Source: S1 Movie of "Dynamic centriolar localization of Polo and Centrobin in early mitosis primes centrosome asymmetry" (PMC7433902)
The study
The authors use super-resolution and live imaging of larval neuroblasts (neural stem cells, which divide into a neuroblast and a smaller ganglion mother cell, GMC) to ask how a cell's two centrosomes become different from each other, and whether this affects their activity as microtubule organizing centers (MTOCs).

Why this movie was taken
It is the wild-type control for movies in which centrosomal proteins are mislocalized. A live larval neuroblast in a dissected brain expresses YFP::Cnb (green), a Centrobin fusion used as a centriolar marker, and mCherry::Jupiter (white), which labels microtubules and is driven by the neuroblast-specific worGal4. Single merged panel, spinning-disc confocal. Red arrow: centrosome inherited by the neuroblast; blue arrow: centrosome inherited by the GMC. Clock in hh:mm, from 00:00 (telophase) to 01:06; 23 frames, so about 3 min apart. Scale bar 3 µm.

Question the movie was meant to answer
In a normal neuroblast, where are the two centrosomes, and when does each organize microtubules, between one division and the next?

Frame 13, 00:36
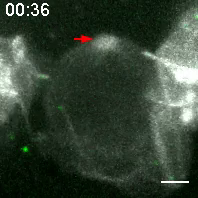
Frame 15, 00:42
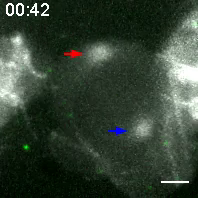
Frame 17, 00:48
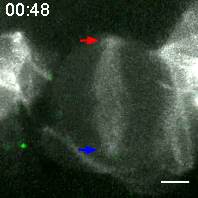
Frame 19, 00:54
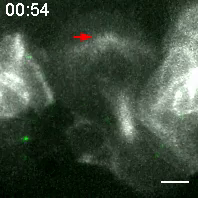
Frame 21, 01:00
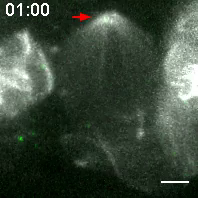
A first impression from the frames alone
A neighbour's pointed, microtubule-rich tip becomes a straight and then convex microtubule-lined front as the neuroblast divides. Seen: through early interphase the neighbour ends in a pointed tip facing the neuroblast. At 00:36 a short bright Jupiter process projects from it. At 00:39-00:45 a bright line follows its edge, and at 00:48-00:51 the tip looks forked. By 00:54 the tip is gone and the edge is straight, and from 01:00 to 01:06 it is a convex, bright arc in front of a darker, possibly nuclear, area. The switch from point to front falls between neuroblast anaphase and telophase. Inference: the dividing neuroblast may release or change a contact or tension that held the tip out, and the neighbour then rounds up and lines that face with microtubules. Independent neurite withdrawal, the neighbour's own cell cycle, or rotation of a curved sheet into focus could also explain it. The notes do not cover this event.

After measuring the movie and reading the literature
Pointed neighbouring cell shows a bright curved edge
In one movie, a pointed cell beside a dividing fly neural stem cell is replaced in the image by a blunt, bright, microtubule-lined edge as the stem cell finishes dividing, most likely because crowded neighbours shift or rotate, although neither this nor an active response of the neighbour could be tested.

The tests that would settle the cause, z-stacks, a membrane marker, a cell-type marker and disturbing the contact, cannot be run on this single-plane-looking merged movie. What follows is one neighbour and one filmed transition.

Larval neuroblasts sit packed among labelled cells, so neighbours may be pushed or rotated when the neuroblast rounds and pinches. Here a neighbour ends in a point from 00:36 to 00:48, with a bright line on its upper edge. From 00:51 a bright line faces the neuroblast: edge prominence is at most 5 grey levels in frames 13-17, then 11, 31, 27, 44, 63 and 76. That is real. The change in bluntness is less secure: the last two frames (37-38 px) match some interphase frames (37-39 px), and an earlier rim ratio did not rise clearly.

The critical frame is 00:51. Line and tip coexist: in 7 of 12 rows the line lies 1.0-1.6 µm inside the outline, while in the other 5 it follows the lower flank. So the fork is a tip plus another line. It could be another face or cell entering the plane, but it does not exclude the same cell lining its own edge.

The history is not a clean cycle. The cluster moves and brightens from the first frame. Frame 1, the previous telophase, already has a blunt, partly lined front that is gone 3 min later, whereas the second arc lasts at least 12 min. The 00:51-00:54 change is the largest at the neuroblast's base, but not on the left or right side.

The exact switch appears in 0 of 5 other movies. The looser event, neighbours flattening or filling toward the furrow, is visible in 3 of 5 movies and 5 of 10 divisions. In a timed test, the telophase step is one of the two largest neighbour changes in 7 of 11 divisions, but 0 of 2 in S6, and 5 of 9 without first steps. This supports neighbours often moving at telophase in these movies, not any particular force or signal.

Ordinary displacement plus focus change is the best account (inferred, about 55%). Chance drift is next, then active rounding after contact release; continued brightening is its best support.

Neither the searched text nor the viewed Figs 2, 3, 6, 7, S2 and S4 discuss neighbours. The nearest opened paper, PMC6138640, reports deformation around larval neuroblasts after ablation. Only this single microtubule-lined edge remains undescribed, which is of low weight.

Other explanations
(a) Slow drift, rotation or independent movement of the cluster, with chance coincidence at telophase (about 20%). For: motion and brightening from frame 1; the second arc persists, whereas the first telophase's blunt lined front was gone by 00:03. Against: the 7 of 11 timing count. (b) Release of a contact or tension, then active rounding and microtubule lining of that same cell (about 15%). For: timing; progressive brightening; in 5 of 12 rows the f18 line already follows the cell's lower flank. Against: line stands behind the tip in 7 of 12 rows; 0 of 5 other movies show it; no contact or force is seen. (c) The neighbour's own cell cycle or process withdrawal (about 7%). For: the bright process disappears after 00:48. Against: no aster or spindle seen; identity unknown. (d) Compression or display artefact (about 3%). Against: lasts 5 frames and is local; upper background is 15-19 grey levels in f1-18 and 20-23 in f19-23.

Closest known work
Nearest, PMC6138640 (opened): live larval neuroblasts among neighbours; ablating a neighbour deforms the neuroblast toward it, and the authors mention deformation of neighbouring cells. Same: neuroblast and neighbours accommodate each other mechanically. Left as new: only a microtubule-lined edge on one neighbour, timed to one telophase without ablation. PMC6562445 (opened): Dictyostelium neighbours cross a dividing cell's furrow; same movement toward a furrow, but migrating amoebae. PMC4696517 and PMC5769646 (search abstracts only): mitotic cells push on pillars or neighbours. PMC10331462 (search abstract only): neuroblast's own mitotic protrusions. Nine searches found no report of this arc.

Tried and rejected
Duplicate frames or saturation jump: none. Green speck as drift reference: tracker locked onto noise in many frames, not used. Rim/interior ratio and tip-angle fits: no clear rise; masks bridged to the neuroblast and the script failed at frame 20; replaced by ridge prominence, which recovers the visible arc. Phase-correlation shifts biased by shape change, so only correlations kept. My first claim that all sides change most sharply at 18->19 was withdrawn: true only at the base. In S4 the largest change is the step after the one chosen (24, 0.582) and in S6 the step before (19, 0.810); these were not counted as hits. A strict neuroblast-locked cycle was rejected: the arc persists after the second telophase but not the first.

